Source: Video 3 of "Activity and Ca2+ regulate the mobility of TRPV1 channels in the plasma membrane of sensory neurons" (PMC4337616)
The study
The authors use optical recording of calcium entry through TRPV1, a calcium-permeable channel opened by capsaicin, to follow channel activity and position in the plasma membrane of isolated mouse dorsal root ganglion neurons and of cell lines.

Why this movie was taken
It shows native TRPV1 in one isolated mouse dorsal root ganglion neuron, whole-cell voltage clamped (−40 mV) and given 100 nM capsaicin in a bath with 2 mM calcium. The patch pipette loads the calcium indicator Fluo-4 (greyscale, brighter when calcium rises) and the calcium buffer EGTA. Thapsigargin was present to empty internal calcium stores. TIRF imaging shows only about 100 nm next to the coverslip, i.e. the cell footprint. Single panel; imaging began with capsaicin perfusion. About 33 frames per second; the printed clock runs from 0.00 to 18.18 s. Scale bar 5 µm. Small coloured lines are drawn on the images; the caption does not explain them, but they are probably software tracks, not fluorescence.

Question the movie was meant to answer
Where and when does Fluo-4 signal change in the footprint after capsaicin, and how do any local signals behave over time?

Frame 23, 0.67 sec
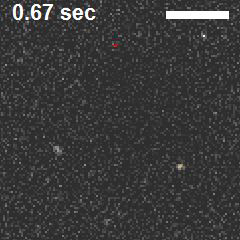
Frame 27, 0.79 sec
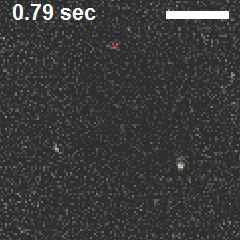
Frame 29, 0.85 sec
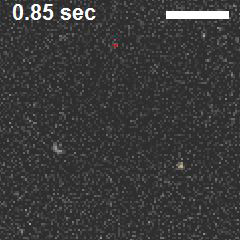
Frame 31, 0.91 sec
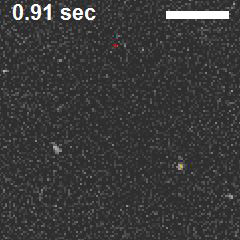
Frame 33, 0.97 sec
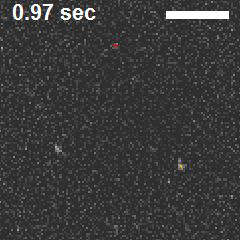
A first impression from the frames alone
Calcium entry is recruited from the rim inward, and the middle of the footprint fills last. Seen: until about 5 s nearly all clear sites lie around the rim of what becomes the bright footprint (both original sites, the sites on the weaker original's side, the upper marked site). The middle is almost blank, apart from a site that lights at 2.2-2.7 and 3.5-3.8 s and weak streaks. Inner sites multiply from about 6-9 s, and the patches in the middle strengthen only from about 15 s. Inference: capsaicin may reach TRPV1 under the cell slowly, through the narrow cleft at the glass or through the membrane, so adherent membrane responds late. Rim membrane richer in TRPV1, or TRPV1 that opens more easily there, would look similar. Fluo-4 loading could mimic it, and normalising to resting fluorescence would exaggerate dim rim sites. If it is drug access, the 18 s growth and lack of desensitisation partly reflect the preparation.

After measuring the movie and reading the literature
Early calcium spots favour the edge; inward wave unproven
In one sensory neuron, 11 of the first 13 lasting capsaicin-evoked calcium spots lay outside the presumed well-adhered centre of its contact area, but the signal did not measurably spread inward within that centre, the middle did not fill last, and the cause of the early bias is untested.

What cannot be tested comes first: there are no raw frames, no image of the processes, no TRPV1 label and no tracer for drug access, so the cause of any early edge bias is open. Everything below is one cell.

The first reader saw calcium entry start at the rim, move inward and reach the middle last, and suggested late capsaicin access under the cell. Only the first part holds, in restricted form.

The movie is normalised. Pixel noise is about 30% lower in a round central zone, as expected if each pixel was divided by its resting brightness; Methods describe normalisation to pre-sparklet images. I take this zone, about 101 of 173 square micrometres, as the adhered cell body: an inference.

Of 13 persistent sites lighting before 5 s, 11 lie outside it, against 19 of 63 later sites; the difference is significant in 9 of 12 overlapping settings and fails at the strictest threshold. Over all sites, onset rises 0.54 s per micrometre of depth (CI 0.08-1.00), and inside sites open about 2 s later by median. These favour the reader. Against: early and later sites do not differ in distance from the outer edge (p=0.24), the correlation weakens after shot-noise correction, and one of the first sites is 3.7 um inside.

Within the central zone no inward order was found (n=46; -0.18 s/um, CI -1.18 to 0.76). A 1.5 s/um delay would have been found 88% of the time, 0.5 only 18%. The middle does not fill last: the deepest rings carry more mean signal at 7 s and half-rise times of hull rings differ by under 1 s, although zone rings vary from 12.7 to 15.2 s. Dim central sparklets may be hidden by normalisation.

Of 4 other movies measured, 0 show a clear order; Video 2, the only other measured neuron, does not, and Video 5 has a weak tendency.

My preferred reading, at 45%, is that early outer sites are on thin processes or loosely attached margin. The authors describe such processes under this footprint, with rapidly rising calcium, but I did not show that the early sites are on them, and central streaks lighting later argue against process geometry alone. Slow exchange, about five chamber volumes in 30 s, can account for continued recruitment over 18 s. Chance in few sites, and slow access as a shallow or two-step delay, remain.

The nearest paper is the source, which does not plot onset against position in the figures opened; ten searches found no such report. Raw onset maps in several neurons with uncaging would decide it.

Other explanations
(1) Chance or zone choice in one cell (about 20%). For: only 4-8 early sites at the two stricter thresholds; hull-edge test p=0.24; I drew the zone; vertical position outweighs edge distance in a regression. Against: Fisher p<0.05 in 9 of 12 settings.
(2) Slow capsaicin access under the adhered cell (about 15%). For: outside-zone sites open earlier (median 7.4 vs 9.5 s) and onset rises 0.54 s/um over the whole hull, CI 0.08-1.00. Against: no depth dependence inside the zone, with 88% power for 1.5 s/um; a site 2.6 um inside opens at 1.9 s; none in Video 2. Shallow delay, or entry through the cell, is not excluded. Deciding tests (cleft tracer, uncaging) cannot be run here.
(3) Normalisation or detection alone (about 8%). For: dim central sparklets would be missed. Against: bright ones would not; the shot-noise correction keeps p<0.05 at 3 of 4 thresholds.
(4) Outer membrane richer in TRPV1, or TRPV1 more readily opened there (about 5%). No TRPV1 label; untested.
Remaining 7%: uneven dye loading, flow direction or other causes.

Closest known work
Nearest, opened: PMC4337616 (source). Same movie; reports processes under the footprint whose calcium rises fast, and slow perfusion. Left as new: only the onset map of one cell, with 11 of 13 early sites outside the presumed soma contact.
PMC8395219 (opened at passages): single-molecule TRPV1/TRPV4 tracking after agonist, cites the source for mobility; passages seen say nothing on where channels open first.
PMC5975717 (opened at passages): capsaicin and axon outgrowth in DRG cultures; passages seen give no subcellular calcium order.
PMC3974850 (abstract opening only): L-type sparklets by TIRF in smooth muscle.
PMC5330534 (abstract opening only): astrocyte calcium pathways separated by compartment; different cell and stimulus.
Ten searches returned no report of rim-first TRPV1 recruitment; openly licensed titles and abstracts only.

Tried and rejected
Loose 4-sigma map of 111 maxima: correlations from -0.48 to +0.52 by onset definition; rejected because it included noise maxima, dropped tracked sites and mixed amplitude with time. A stricter map without the marked sites: weak correlations, but early sites shallower in the zone at low threshold (Mann-Whitney p<0.001 uncorrected; p=0.30 shot-noise corrected). Regression there gave vertical position -0.03 to -0.28 and edge distance -0.03 to 0.14; flow direction is unknown, so not pursued. A check replaced both, filling coloured pixels per frame. Raw frames are unavailable, so F0 was inferred from noise. Overlap of early sites with processes was not tested.

